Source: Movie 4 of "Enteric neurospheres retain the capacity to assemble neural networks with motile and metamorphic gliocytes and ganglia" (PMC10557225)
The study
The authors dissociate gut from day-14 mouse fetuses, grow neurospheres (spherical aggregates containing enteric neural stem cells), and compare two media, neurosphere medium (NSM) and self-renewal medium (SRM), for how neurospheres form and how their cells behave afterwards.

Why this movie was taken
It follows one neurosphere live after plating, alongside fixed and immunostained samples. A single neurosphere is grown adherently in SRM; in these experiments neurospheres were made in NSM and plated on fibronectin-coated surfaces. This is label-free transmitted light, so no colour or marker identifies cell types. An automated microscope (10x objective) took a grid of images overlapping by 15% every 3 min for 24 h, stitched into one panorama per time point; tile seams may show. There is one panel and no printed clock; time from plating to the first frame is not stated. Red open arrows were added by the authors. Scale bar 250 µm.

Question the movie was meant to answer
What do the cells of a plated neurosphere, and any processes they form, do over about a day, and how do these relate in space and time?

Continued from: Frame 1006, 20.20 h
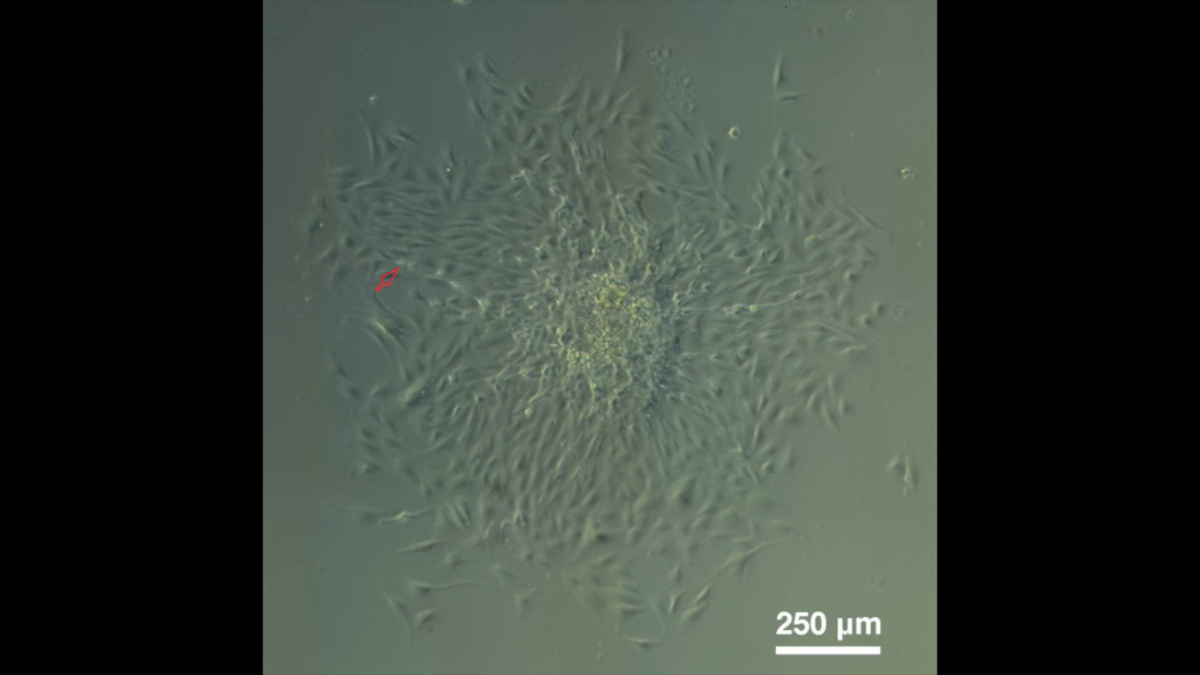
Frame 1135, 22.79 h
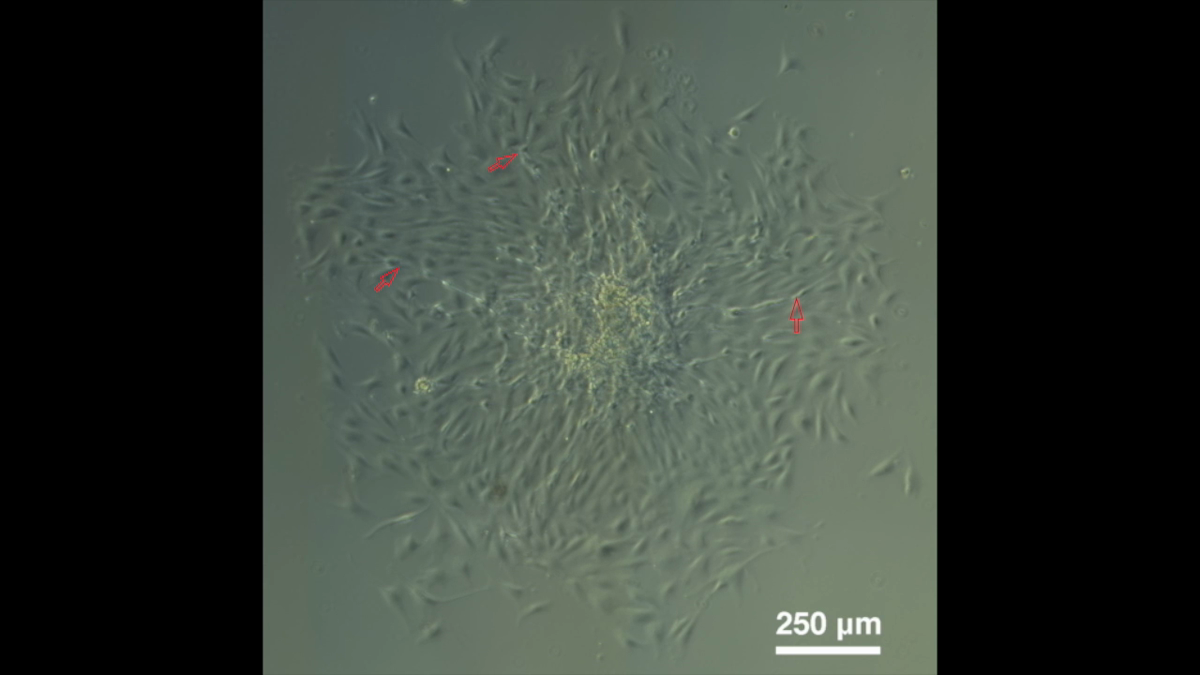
A flat cell below the gap dies or detaches abruptly. Broad and spread at 21.78 h, it draws up between consecutive frames at about 21.8 h into a large, granular, bubbling body that contracts over the next few minutes and persists. Collapse of a spread cell with a blebbing surface fits apoptosis better than mitosis.

The small refractile cells keep their connections on two flanks. Opposite the gap, the strand is a thicker, gently curved line of about 200-300 µm at the new arrow, its core-side part fading but still traceable. Near the gap, the line from the cluster persists as its outermost bodies shift about 30 µm outward. Cords above the core break into clustered bodies, yet those at the upper arrow advance about 50 µm.

Two lower-rim cells divide, cleaving at about 21.1 and 22.1 h. Beyond the rim, the outermost pair opposite the gap swing apart, one body moving back toward the sheet while their tips still touch. Above the core, two leaders also part after meeting. Both resemble contact inhibition of locomotion, but contacts between enteric crest cells in the gut are mainly adhesive (PMC4101823), so this is a guess.

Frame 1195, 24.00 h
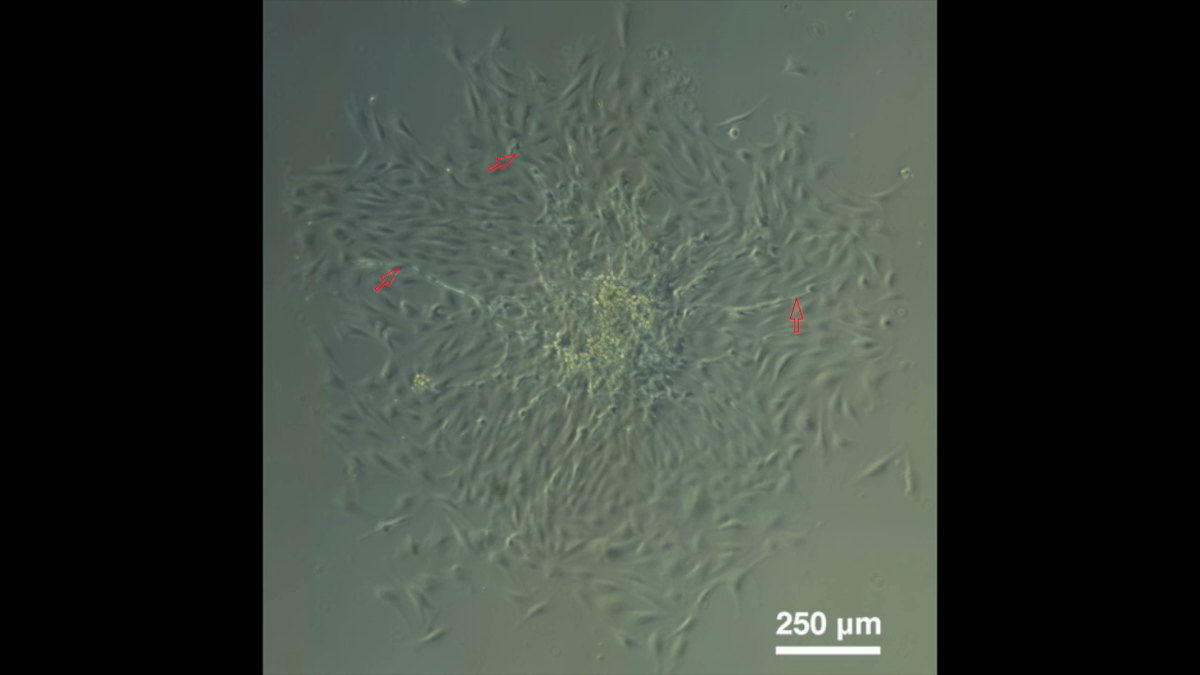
The line near the gap draws straight while the cells at its outer end keep advancing. What was a beaded row becomes a thin, nearly straight line about 170 µm long, clear from about 23.4 h, and the outermost bodies at the nearby arrow move some 60 µm toward the rim. A neurite or linked chain pulled taut between an anchored base and moving outer cells would fit. Opposite the gap, the strand's core-side part becomes clear again, so its previous fading was temporary or partly out of focus.

Below the gap, the granular body keeps its blebbing surface and small bright fragments lie beside it from about 23.1 h, without respreading, which strengthens the case for apoptosis. A rounded cell above the core flattens early on, consistent with mitosis. The curved process near the lower leader is lost.

Over the day, the flat sheet has widened from nearly 0.9 to roughly 1.4 mm, with the small refractile cells and their strands spreading over it behind the rim. Neuronal or glial identity still requires the immunostained samples.

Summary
The plated neurosphere works as a source of cells. Flat, motile cells crawl from it over fibronectin, while smaller refractile cells and thin strands move or extend across the layer they make. At 0 h the sheet was already nearly 0.9 mm wide around a dense core. By 24 h it was about 1.4 mm wide, had filled most of the flank gap, and surrounded a less compact core. Leading cells often advanced 15-30 µm per hour, several with a follower joined to them by a thin process, but two of the leaders stalled after about 14 h while cells behind them caught up. Cells divided throughout: at least 15 were seen to round up, become two-lobed and respread, from 0.48 h to 22.1 h, at the rim, within the sheet and beside strands. One flat cell collapsed into a blebbing body at 21.8 h and probably died. Some strands were short-lived: one along the gap broke up at 2-2.6 h, and a radial one near it was straight only from about 5.6 to 7.4 h. Another, opposite the gap, was traceable from about 4 h and extended to over 300 µm by 20.2 h.

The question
The movie answers partly. The flat cells lead and cover the substrate first, and the small cells and strands follow over ground they already occupy, staying behind the rim. The three groups followed by the arrows moved outward at about 9-14 µm per hour, close to the 13 µm per hour of the rim, so they keep pace without overtaking it. Thin lines, roughly radial, often join these groups to the core. The same order is known in fetal gut, where crest cells lead and neurites follow (PMC4101823). The movie does not show which cells are neurons, glia or mesenchyme, whether strands are neurites or cell chains, or whether flat cells guide them. The file holds only about 400 distinct images; at 3 min each they would span 20 h, so true rates could be about a fifth higher.

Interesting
1. Outgrowth of the strands is intermittent. The strand opposite the gap kept its line to the core while its outer end moved out in bouts, and the one near the gap drew straight as its outer cells advanced (23.4-24 h). Moving outer cells may tow neurites or chains. I am fairly sure of the shape changes, less so of tension, because focus may contribute. Laser cutting, myosin inhibition and z-stacks with a neuronal reporter would test this.

2. Cells divide at the rim, beyond it and within the sheet, so proliferation as well as emigration probably enlarges it. A few dividing cells were small and refractile and lay near the core or beside strands (6.4, 8.6 and 16.0 h), so not all such cells are finished neurons. I am confident of division, not of its share. A nuclear reporter, EdU labelling and mitotic blockade would measure it.

3. Losing a contact can free a cell. A process recoiled 30-40 µm within minutes (11.56 h), and its owner then moved out and detached by 13.8 h; opposite the gap, a follower's rear process let go at about 12 h and it closed up on its leader. Contact may therefore both guide and restrain these cells. This is a guess from few cells. Tracking labelled cells with N-cadherin blocked, or after cutting the links, would test it.

